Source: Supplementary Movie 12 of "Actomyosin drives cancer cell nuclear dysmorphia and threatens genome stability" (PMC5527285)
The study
The authors ask what controls the shape and integrity of the nucleus in human cancer cells, using siRNA, drugs that act on the actomyosin cytoskeleton, and imaging in culture and in living mice.

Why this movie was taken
It is the drug-treated half of a pair; Supplementary Movie 11 shows an untreated tumour. MDA-MB-231 human breast cancer cells were injected under the nipple of nude mice and grew into a tumour. In the anaesthetised mouse, the exposed tumour was bathed in 50 µM Y-27632, an inhibitor of ROCK (a kinase that promotes actomyosin contractility), with 30 min allowed for it to diffuse in. Imaging was within 20–80 µm of the tumour margin. Green is AcGFP-LAP2β, a nuclear envelope marker. The cells also carry H2B-mCherry (chromatin), not shown here. Single panel, one frame per minute, 30 frames, about 29 min. Scale bar 20 µm; the printed clock and scale label appear flipped.

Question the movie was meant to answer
How do the outlines of tumour cell nuclei behave over time in a living mouse when ROCK is inhibited?

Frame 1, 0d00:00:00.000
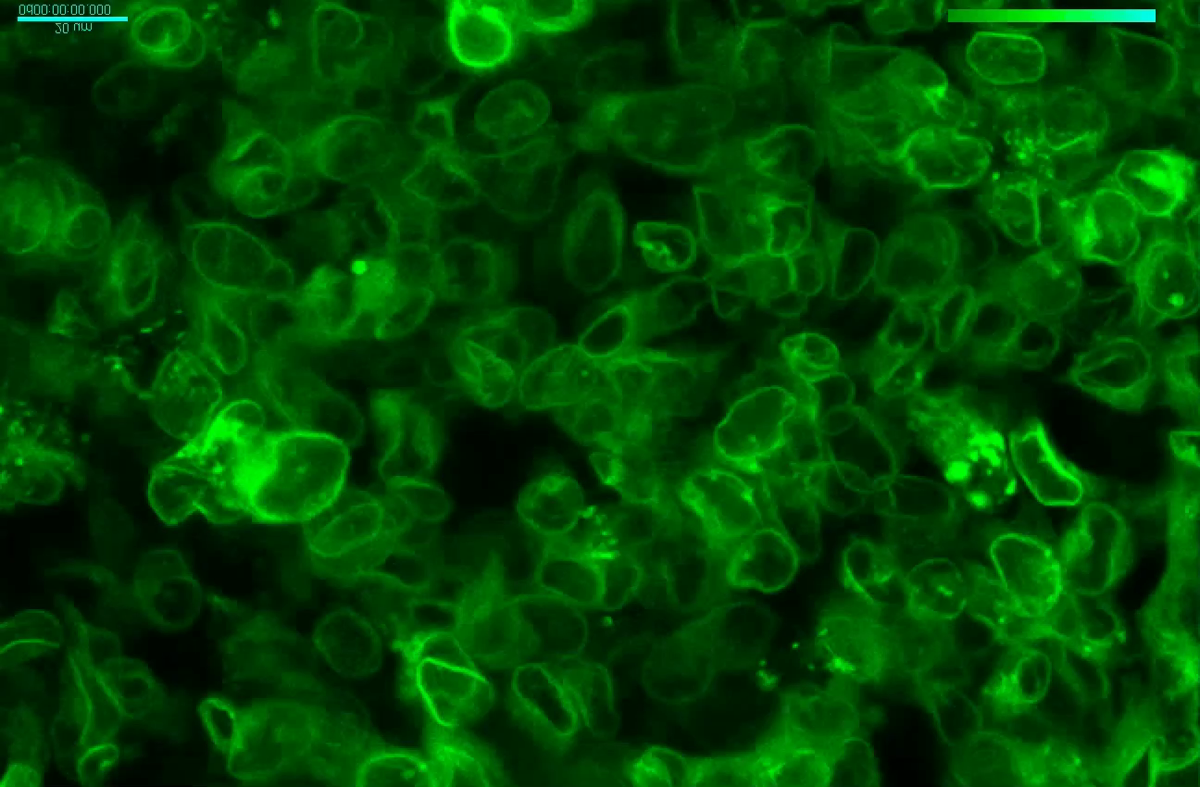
The system is a living breast tumour in which closely packed MDA-MB-231 cells share space with unlabelled material, probably host cells, matrix or vessels in the dark gaps. LAP2β sits in the inner nuclear membrane and binds lamins and chromatin, so its thin rim traces each nucleus's outline. That outline reflects a balance: lamina and chromatin resist deformation, while the cell's actomyosin, crowding neighbours and matrix push and pull on it. ROCK normally raises myosin II activity, largely by keeping its light chain phosphorylated. Y-27632 should therefore lower contractile force, and the movie asks how much nuclear outlines still change without it.

The drug has already had 30 minutes to diffuse in, so this is a treated state, not a baseline. Most envelopes look continuous, and many are smooth ovals, yet shapes vary: a bean-shaped nucleus borders a dark gap, and several others are indented or crossed by a line, probably a fold or an overlapping nucleus. Such shapes could be held by crowding or a weak lamina rather than current contraction. Rim brightness differs widely, probably through reporter expression and focus. Cells filled with bright clumps may be dying, or may be phagocytes holding debris. One frame cannot show whether any outline is fluctuating.

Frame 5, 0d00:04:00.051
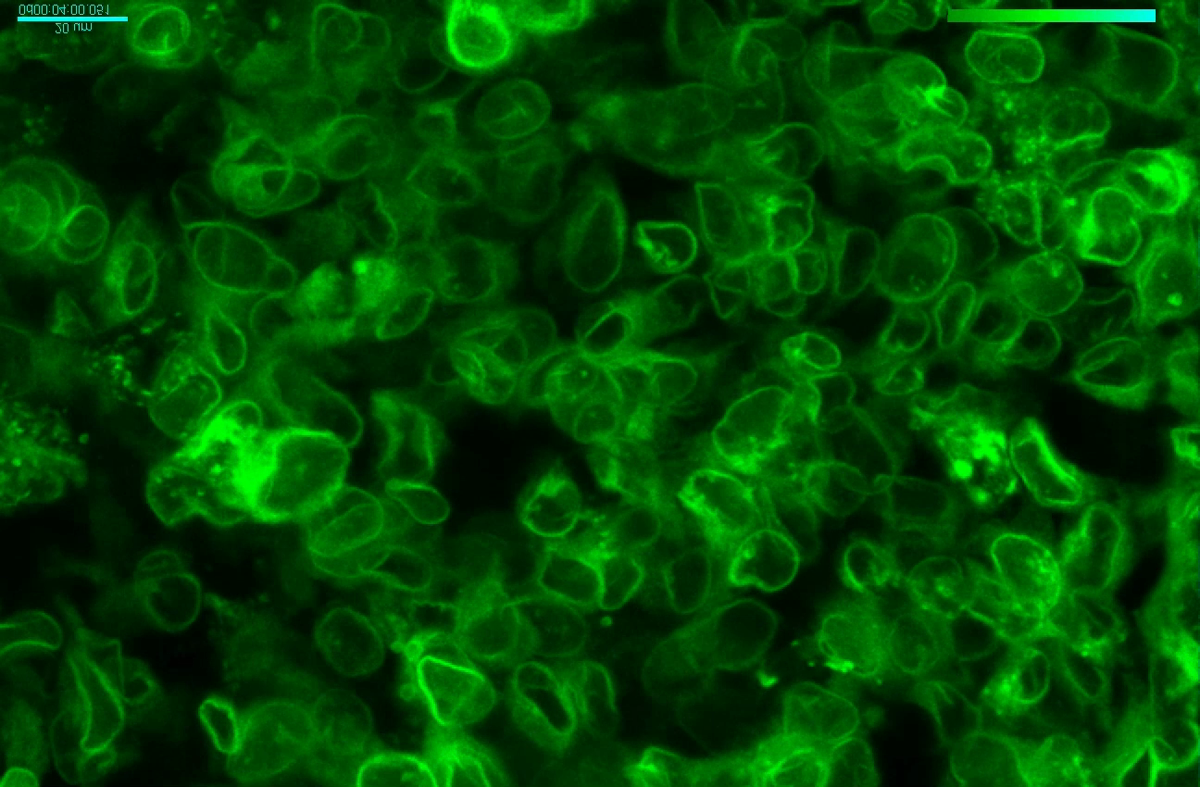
Most nuclei largely keep their shape over these four minutes, as expected if little active force is pushing on them, though such a short window cannot show that ROCK inhibition is the reason. The bean-shaped nucleus beside the dark gap stays bent, and its creased neighbour across the gap keeps its internal line. Bends that last like this, with contractility presumably lowered, are probably held by crowding, matrix or a set lamina rather than by moment-to-moment actomyosin pulling.

The most striking change is a nucleus in the dense cluster that goes from a scalloped oval through a flattened edge at one minute to a deep kidney shape by two minutes. The inner edge of the notch then sharpens by three and stays. Its near neighbours change far less, so real buckling of this one nucleus is possible. A section moving through an existing indentation would look the same, and a single plane cannot decide. Rims also sharpen across the whole field over the first three minutes, but the opening frames are coarsely encoded, so that sharpening is weak evidence for either tissue movement or envelope change.

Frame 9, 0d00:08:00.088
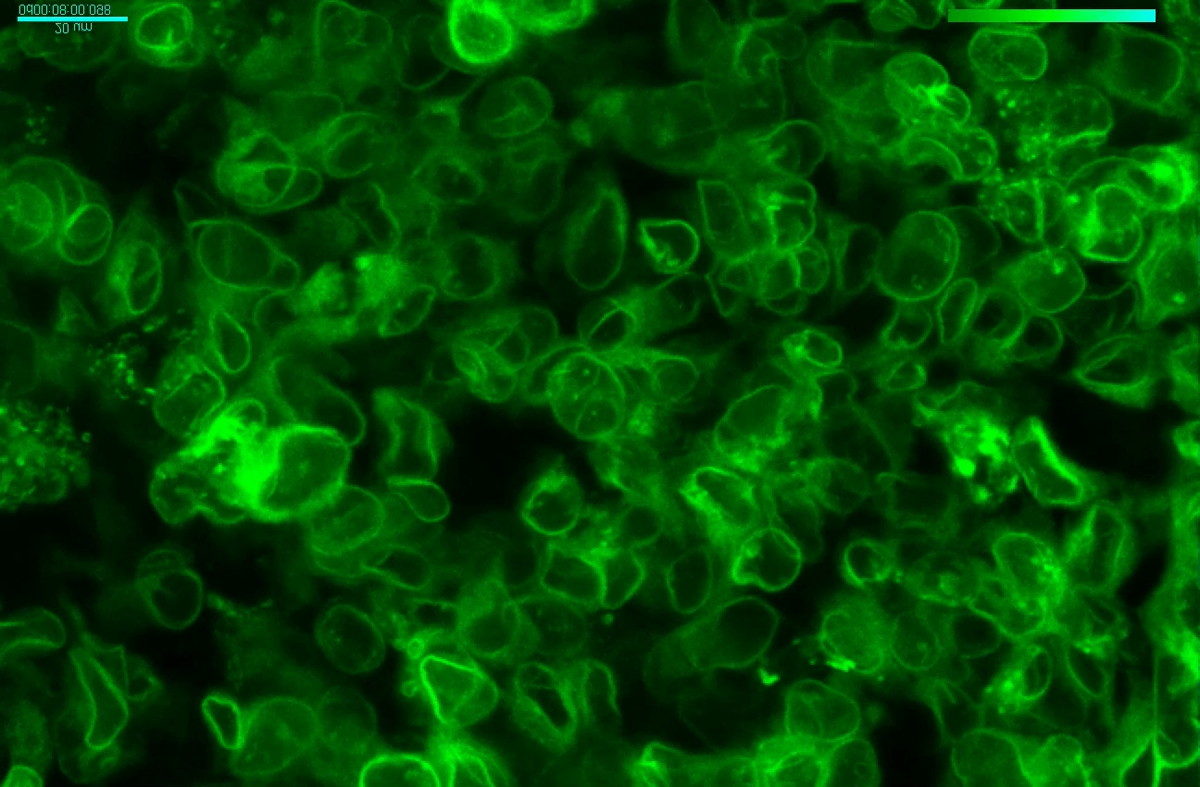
Most nuclei hold their outlines for a further four minutes, including the bean-shaped nucleus and its creased neighbour beside the dark gap. With ROCK inhibited, this persistence suggests that their bends are standing shapes, set by crowding, matrix or the lamina, rather than rapid cycles of push and recoil. Small fluctuations could still pass unseen at one frame per minute.

The kidney-shaped nucleus in the dense cluster keeps a curved inner edge, but one lobe gradually loses its sharp rim and the notch looks shallower. Partial relaxation is possible. Over the same minutes, though, a large nucleus in the central group gains a more complete rounded rim while other rims dim, so slow drift through depth is the likelier cause, and it strengthens the earlier reading of this indentation. No envelope visibly ruptures, and the clump-filled cell beside the bean-shaped nucleus stays in place, with no clear sign of active debris clearance.

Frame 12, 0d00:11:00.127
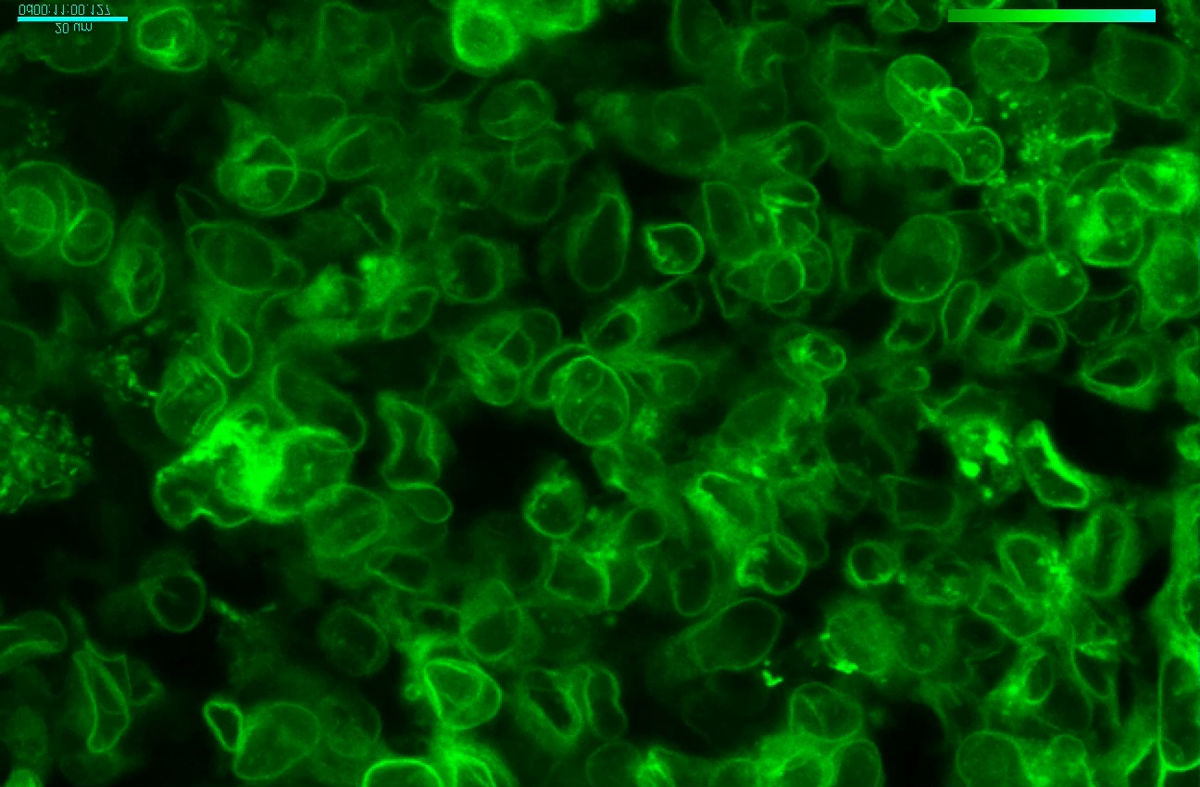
Most nuclei are probably holding their three-dimensional shape while the tumour shifts beneath the imaging plane. From eight to nine minutes the outlines barely change. Within the next minute, many unrelated envelopes change together, in the largest shared change since the opening minute, and the new view largely persists to eleven minutes. A notched nucleus right of the central group loses its crisp rim, a crescent-shaped nucleus hugging the already rounded central one becomes distinct, a triangular nucleus near the lower edge continues to round, and the slit in the creased nucleus looks more open. Independent pushing by each cell's actomyosin would not be expected to synchronise like this, so a depth shift, perhaps from the animal's movement, fits better. It comes on top of the slow drift.

The bean-shaped nucleus stays bent, but its gap-facing wall looks slightly more indented by eleven minutes, either a new section or a small real deepening. In the dense cluster, the former kidney shape now shows mainly one rounded lobe. The clump-filled cell shows fewer clumps, which the same shift could explain without debris clearance. Before and after the step, outlines stay quieter, consistent with low contractile force under ROCK inhibition, which this movie alone cannot prove.

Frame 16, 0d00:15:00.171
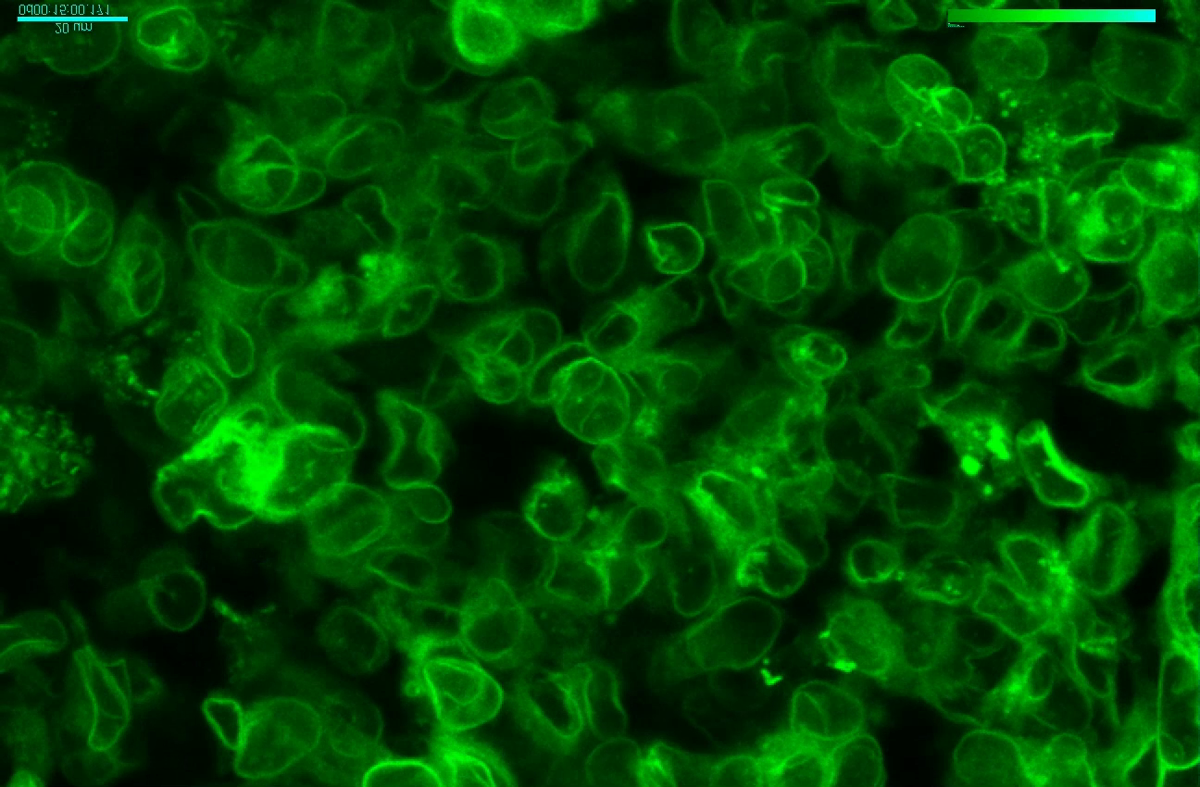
Most nuclei stay quiet for another four minutes, and the abrupt tissue-wide shift seen between nine and ten minutes does not recur. The large, smooth oval nucleus above the dark gap is especially informative: its outline stays evenly rounded from minute to minute, without the dents or bulges that strong, changing forces might produce. Its rim softens along one side while staying sharp on the other, as expected if the plane creeps toward a sloping part of the envelope. The bean-shaped nucleus and its creased neighbour also stay bent and creased, so smooth and bent nuclei alike are fairly steady. Irregular shape and active fluctuation are therefore separable here.

The main exception is the once kidney-shaped nucleus in the dense cluster, whose visible profile fills out into a more angular shape. Slow sectioning through an irregular nucleus could produce this, as could real remodelling. The clump-filled cell keeps its main clumps, with only minor rearrangement.

Reduced actomyosin force under ROCK inhibition would explain the general calm, but tight packing or poor health of cells in the exposed tumour could also contribute. LAP2β reports envelope shape, not myosin activity.

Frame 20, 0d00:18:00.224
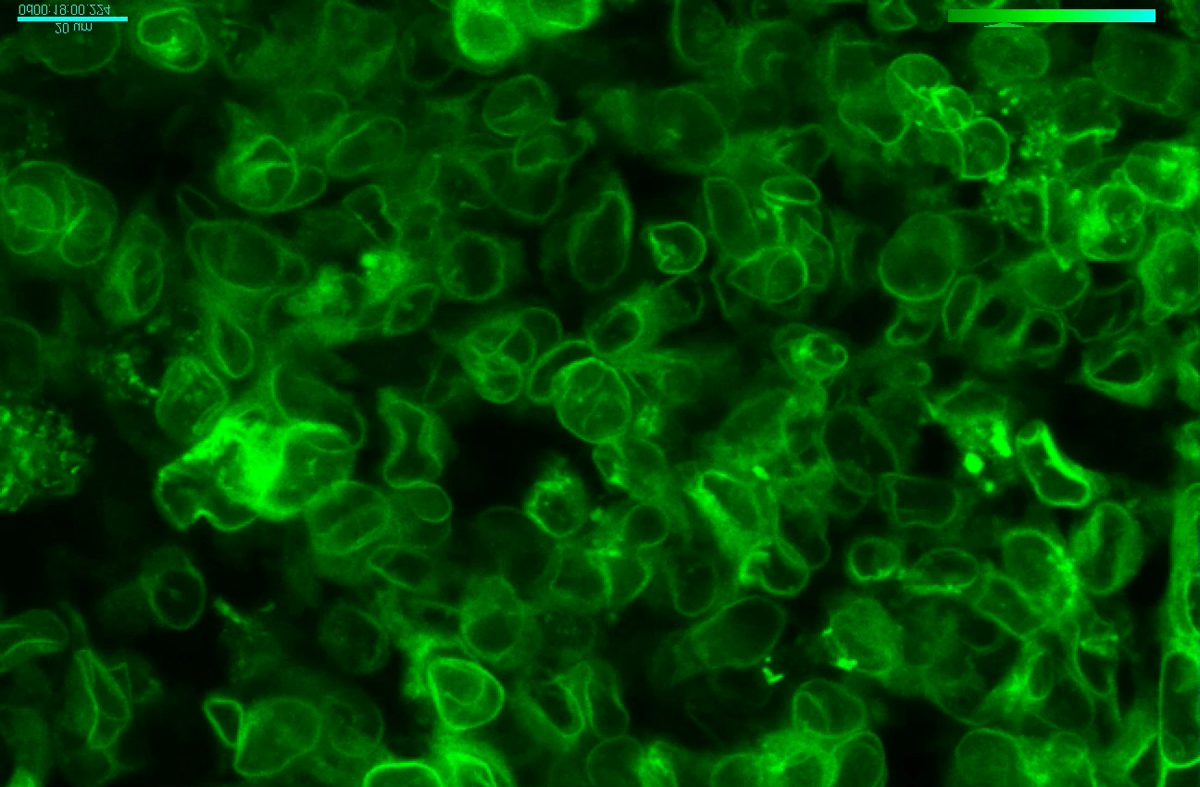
Most nuclei again seem to keep their three-dimensional shape while the plane cuts them at a slightly different depth, mainly between 15 and 18 minutes. Below the bean-shaped nucleus, a nucleus crossed by a crease loses that line and looks more evenly filled. Its neighbour does the reverse, exchanging internal spots for a clear oval rim. The large smooth oval continues to lose its rim on one side and to fill with faint LAP2β signal there, while its opposite rim stays crisp, as expected when the section slides along a sloping envelope. Opposite changes in nuclei sitting at different depths fit tissue drift better than a common change in force, though real unfolding of the creased nucleus remains possible.

From 18 to 19 minutes, outlines barely change. The bean-shaped nucleus stays bent throughout, and no envelope visibly ruptures or throws out a bulge. That remains consistent with low actomyosin force under ROCK inhibition, without proving it.

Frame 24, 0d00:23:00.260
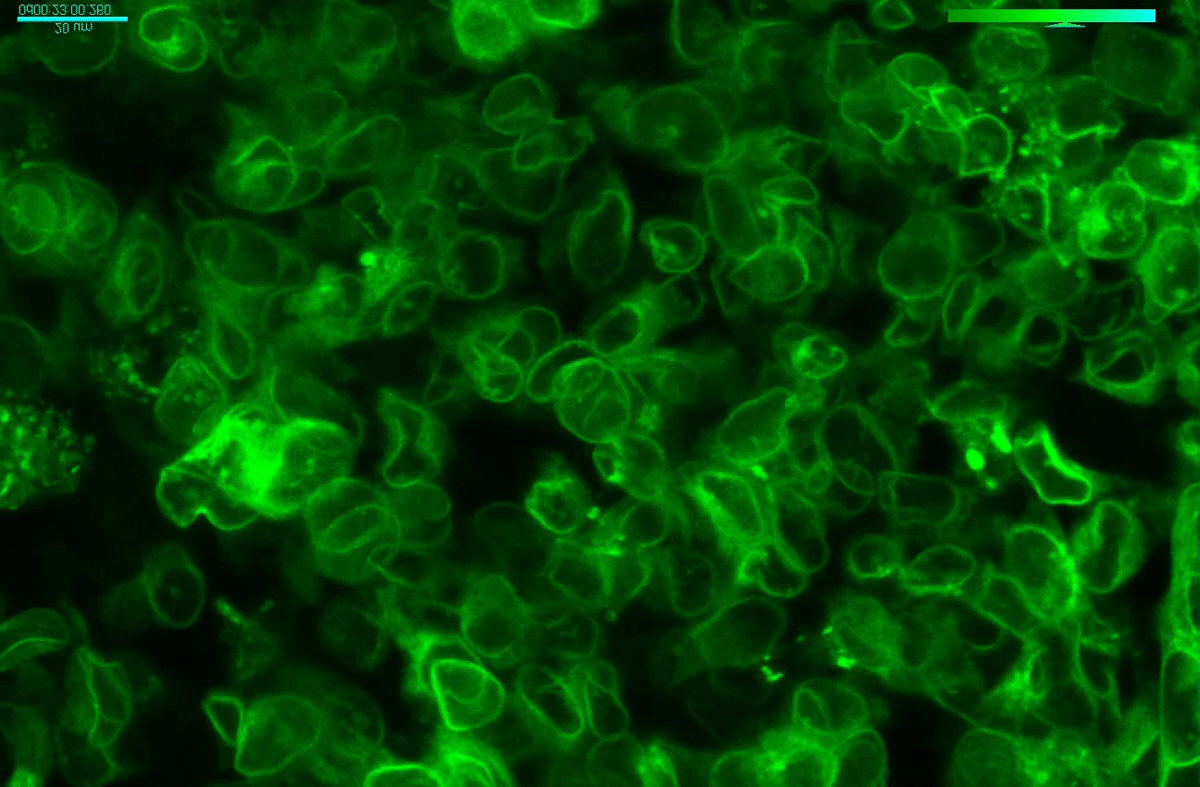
Most nuclei keep steady outlines for about three minutes. Then, between 22 and 23 minutes, the tissue apparently begins to shift in depth again, more gently than at nine to ten. The notched nucleus right of the central group, which lost its rim in that earlier step, regains a clear outline of similar form. A nucleus just below the large central one becomes a fuller oval, and a large nucleus near the upper edge sharpens. A small pointed nucleus above the centre meanwhile dims and loses its sharp tip. A shape that vanishes and returns is best explained by a stable nucleus leaving and re-entering the plane. The mixed changes in unrelated cells also fit that better than contractions in each cell, though slight compression of the tissue could add to them.

The bean-shaped nucleus keeps its bend, strengthening the reading of a standing shape, and its clump-filled neighbour keeps its main clumps. No envelope visibly ruptures or bulges. Between shifts, then, envelopes remain quiet, as expected if ROCK inhibition has lowered actomyosin force, although this tumour alone cannot show that.

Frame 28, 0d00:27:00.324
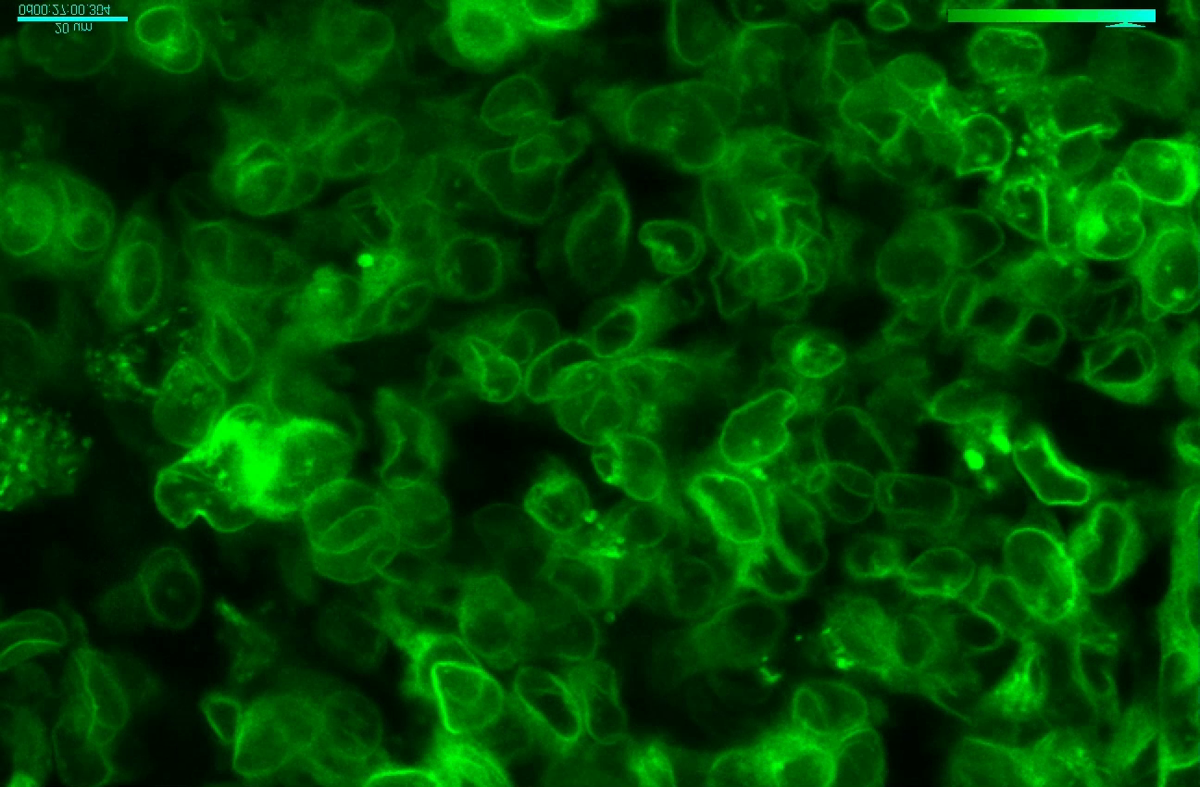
Most nuclei still keep their general shape while the tumour goes on shifting in depth. Outlines change from 23 through 26 minutes, fastest between 23 and 24, then settle from 26 to 27. The faint oval nucleus between a large, thin-rimmed nucleus and its rectangular neighbour shows this well. Part of its envelope is already visible at 23 minutes, and its lower edge fills in over the next few minutes until the outline is complete. The same oval was visible in the opening minutes, so an existing nucleus has come back into the plane rather than built a new envelope. Over the same minutes, the large nucleus in the central group loses its crisp rim, while a nucleus to its right gains a sharper one. A slight brightening and softening of the whole image at 25 minutes makes faded rims alone weak evidence.

The bean-shaped nucleus stays bent. The large nucleus below it shows a fuller lower edge, which could be slight rounding but fits the new section better. No envelope visibly ruptures or bulges. The overall persistence of form remains consistent with weakened actomyosin under ROCK inhibition, which this movie alone cannot prove.

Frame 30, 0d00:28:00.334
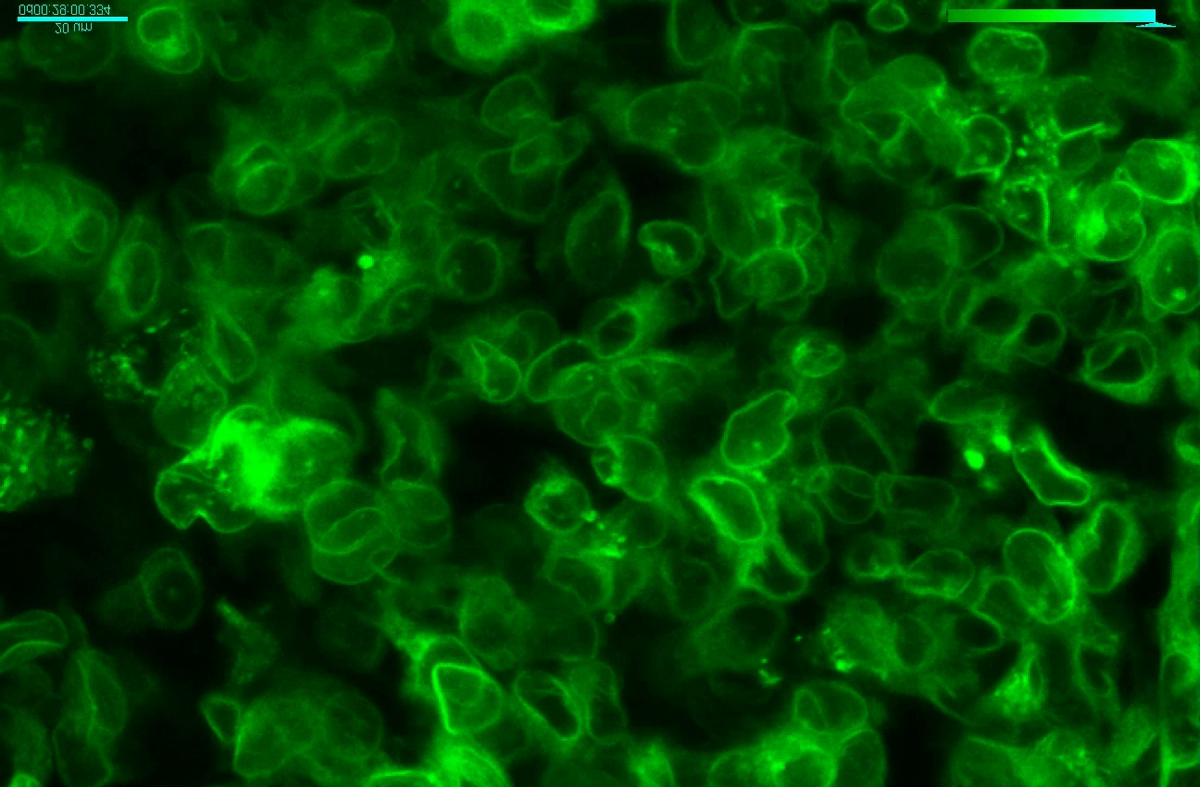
The tumour nuclei barely change shape in these last two minutes, among the quietest of the movie: outlines on both sides of the dark gap stay in place, with only slight shifts in position and rim sharpness. The faint oval envelope beside the rectangular nucleus is still there, as expected of an existing nucleus brought into the plane. The bean-shaped nucleus ends the movie bent, its creased neighbour still carries an internal line although the slit beside it is wider than at the start, and no envelope visibly ruptures or bulges.

Across the half hour, outline changes mostly built up slowly in many cells at once, with faster shared episodes at nine to ten and 22 to 26 minutes. That fits tissue drift better than each cell's actomyosin working on its own nucleus. The nucleus in the dense cluster that became kidney-shaped and then angular is the clearest case that drift may not fully explain. With ROCK inhibited, weaker contraction probably leaves mainly standing shapes, held by crowding, matrix or the lamina. Fluctuations faster than a minute could be missed, and this movie alone cannot show whether inhibition caused the calm.

